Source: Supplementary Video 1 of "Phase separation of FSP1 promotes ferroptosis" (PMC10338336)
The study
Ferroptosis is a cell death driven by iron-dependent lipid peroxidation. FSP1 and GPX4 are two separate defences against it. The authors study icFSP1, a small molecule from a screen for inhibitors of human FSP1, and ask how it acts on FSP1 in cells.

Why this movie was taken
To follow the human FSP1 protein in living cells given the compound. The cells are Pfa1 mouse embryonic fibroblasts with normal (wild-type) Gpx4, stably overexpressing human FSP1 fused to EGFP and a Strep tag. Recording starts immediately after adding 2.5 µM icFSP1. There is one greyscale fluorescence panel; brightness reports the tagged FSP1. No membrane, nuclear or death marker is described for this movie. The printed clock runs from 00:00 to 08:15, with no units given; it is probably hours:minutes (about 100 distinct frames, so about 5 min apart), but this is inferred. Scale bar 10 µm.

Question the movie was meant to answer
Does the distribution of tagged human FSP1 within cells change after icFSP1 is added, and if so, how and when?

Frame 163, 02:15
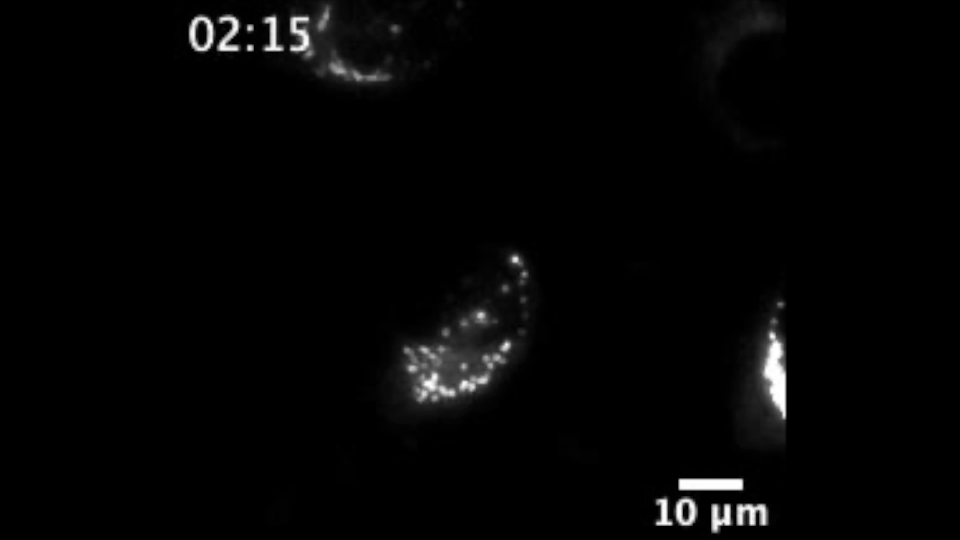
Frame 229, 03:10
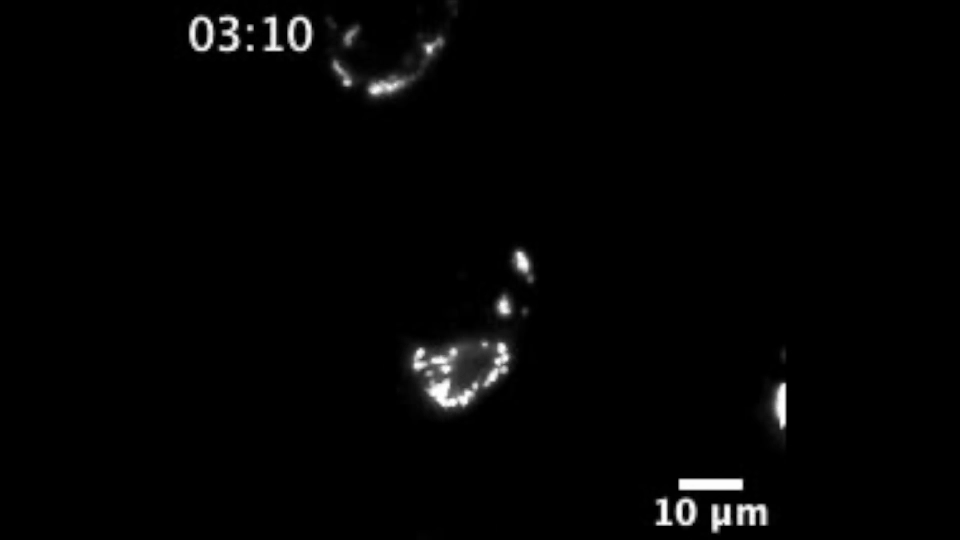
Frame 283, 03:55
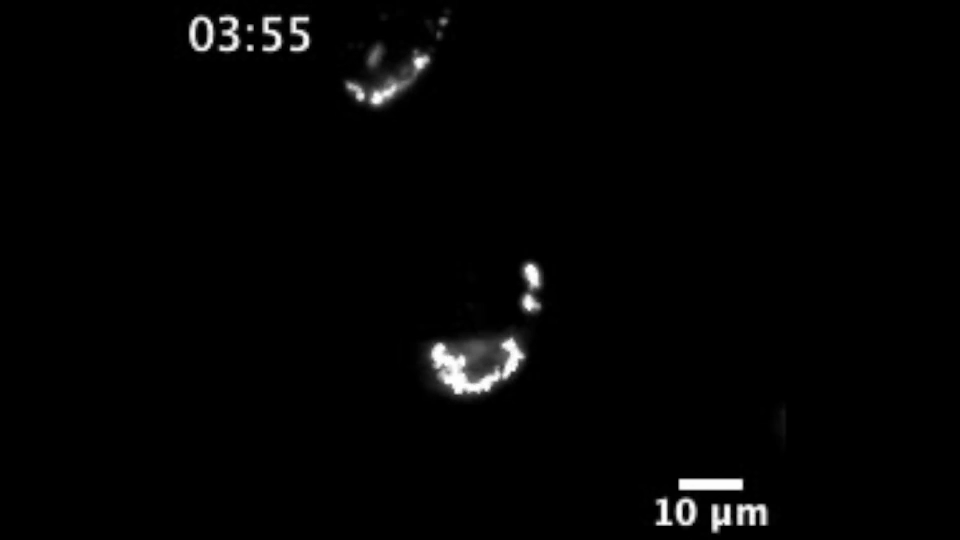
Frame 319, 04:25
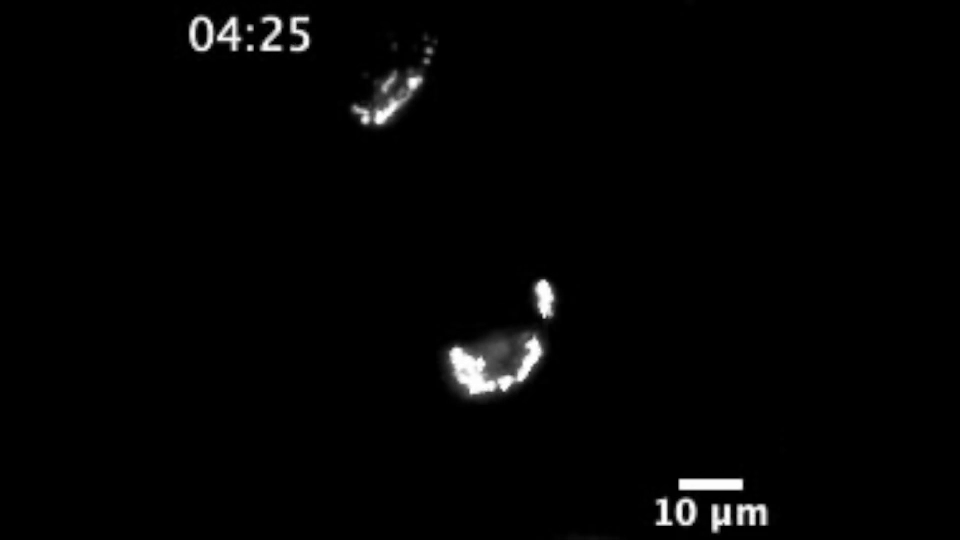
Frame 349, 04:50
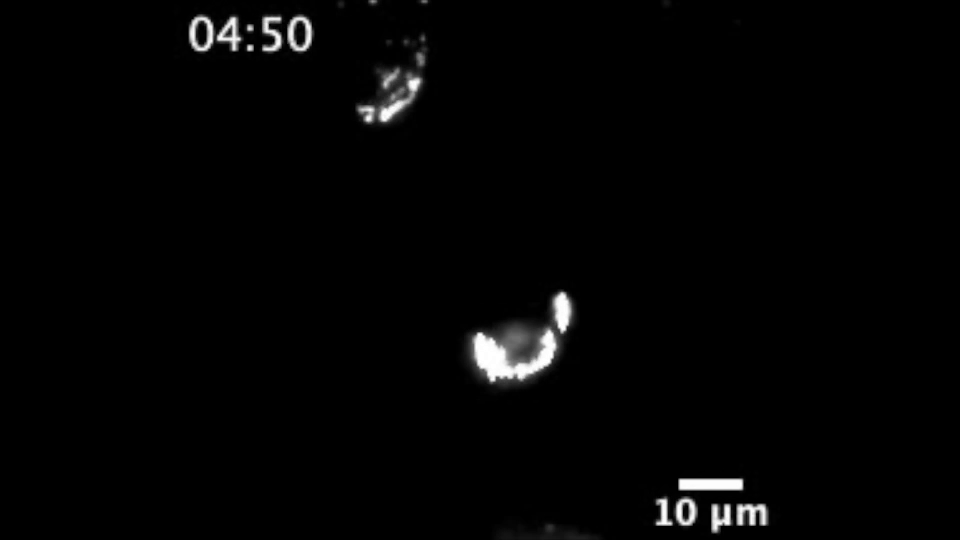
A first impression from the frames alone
In two separate cells the FSP1 ring around the nucleus collapses to less than half the earlier nuclear width. Seen: at 01:15 to 01:50 the central cell's puncta outline a nucleus roughly 20 µm across. From about 02:00 the outline becomes a one-sided crescent, and it ends as a body about 9 by 11 µm. The upper-left cell has a similarly wide arc at 02:15, and from about 03:15 to 04:50 it shrinks into a patch only several µm wide, although its clusters stay separate rods and dots. The collapse therefore does not require the clusters to fuse. Established: aggresome-like collection beside the nucleus can gather protein, while cell rounding, detachment or nuclear shrinkage would also pull in perinuclear material. Inference: there may be a second, later response, distinct from condensation, that reorganises the cytoplasm or shrinks the cell. The black background hides the cell edge and nucleus, so quiet rounding or death cannot be excluded here. Companion recordings where cells stay spread argue against contraction as a general requirement, but do not settle it for these two cells.

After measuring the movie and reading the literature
FSP1 droplets gather at one nuclear side
In one fully visible cell the bright ring of FSP1 droplets shrinks into a compact clump, and in a companion movie of the same cells and dose two of three cells show similar shrinkage while the nucleus stays large, so the droplets are probably gathering and merging beside the nucleus, although the nucleus of the first cell cannot be seen late on.

The test that would settle this, a visible nucleus or cell edge in the two filmed cells, cannot be run: the background reaches zero display level in the first 1:45 and stretching the contrast recovers no late outline.

After icFSP1 is added, tagged FSP1 beads up around the nucleus. The reader saw this ring later become much smaller than the nucleus and proposed a second, contracting response. The shrinkage is confirmed in one of two cells. In the central cell puncta fit a circle of 20.6-22.3 µm at 01:25-01:55. From about 02:00 they vacate one side without loss of overall length; then, mainly from 03:25 to 05:30, the pattern compacts. Its hull falls from 316 to 90 µm² by 08:15. Bright area is steady through the main compaction while clusters merge, so loss from focus is unlikely; it falls about 20% later. The upper-left cell narrows from 10.8 to 5.7 µm but hardly shortens, is cut by the field edge, and gains material later.

Supplementary Video 4, the same cells and dose with cell bodies visible, is the best control. In two of three measured cells the ring becomes a clump on one side. In the lower-right cell the hull falls 76% while the nucleus reads 20.1, 20.3 and 19.6 µm; in the upper cell the hull falls from 226 to 55 µm² while it reads 19.0 then 19.4 µm. The third cell keeps clumps around its nucleus, and the one cell in Video 3 forms no one-sided clump, so the outcome varies. Cells dying in Video 2 round up and bleb.

Seen, then: condensates can compact this strongly beside a nucleus that does not shrink, in two cells. Inferred: the central cell did the same (about 0.8). Against it, its last arc is tighter than its earlier nucleus, and most of its compaction follows 03:55, whereas Video 4 is washed out at 4 h. Contraction of this cell is therefore not excluded (about 0.1), but nothing requires it.

What moves the droplets is untested. Aggresomes and liquid-like viral inclusions gather similarly, partly along microtubules, but the paper's aggresome stain did not match at 120 min.

The paper reports movement and fusion, pictures this cell's crescent in Fig. 2c and the same change in Fig. 3b, and shows less compacted arcs in Fig. 4. Only the measured spread and the one-sidedness are added here: probably an ordinary late stage of a reported process.

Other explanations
1. Cell or nuclear shrinkage or rounding, including quiet death. For: tight late arc; hidden outlines; no matched control after 4 h. Against: 2 of 2 compacting Video 4 cells keep their nuclei; the Video 3 cell stays spread to 05:50; Gpx4 is wild type; deaths in Video 2 show blebs. About 0.12 as the main cause.
2. Turning or defocus of the ring. For: widefield-like haze, drift of about 100 px. Against: bright area and summed display signal are conserved through the main compaction. About 0.05. Bright area does fall about 20% after 05:30, which could be packing or overlap.
3. Display clipping. It explains the lost nucleus and cell edge, not the movement and merging of puncta, which hold at thresholds 40-100. About 0.03 as main cause.
4. Classical aggresome (a mechanism within the best explanation). Similar geometry, but the paper reports no clear colocalization with aggresome or ubiquitin stains at 120 min; later stages untested.

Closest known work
Nearest: PMC10338336 (source, opened): same cell, compound, movement and fusion, and the crescent is pictured. Left over: only the measurement of spread and the remark that the gathering is one-sided.
PMC6322900 (opened, passages): polyglutamine aggregates form a compact perinuclear aggresome over hours, seeded at the microtubule-organising centre and grown mainly by diffusion as the cytoplasm clears. Same geometry; different protein, no drug.
PMC1090566 (opened, passages): EB1-ΔN2-GFP perinuclear aggregates need microtubules to move and are internally cohesive. Different trigger.
PMC11125917 (review, opened, passages): liquid-like viral inclusions coalesce and gather near the nucleus depending on microtubules. Different material.
PMC10643123 (opened): keyword search for condensates/perinuclear, no match.
PMC13288479 (abstract only): one-sided viral vesicle clusters with aggresome formation.

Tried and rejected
Loss from focus: bright area and summed display intensity did not fall with the hull during main compaction. Threshold dependence: 40, 60 and 100 agree. Stretching contrast to recover late outlines: none recoverable. Circle fits as late nuclear size: unstable. First Video 4 contours: frame 125 of the lower-right cell leaked into a neighbour, so contours were redone with a smooth path for three cells. In these, early lower-right values (14.3-17.1 µm) are biased low by haze, frame 311 of the lower-right and upper cells misses part of the nucleus, and the search is capped at 14.5 µm radius; so no nuclear growth is claimed, only absence of shrinkage. Upper Video 4 cell hull before frame 125 is unusable because little exceeds threshold (16 µm² at frames 63 and 94). Upper-left main cell after 04:50: material crosses the field edge.

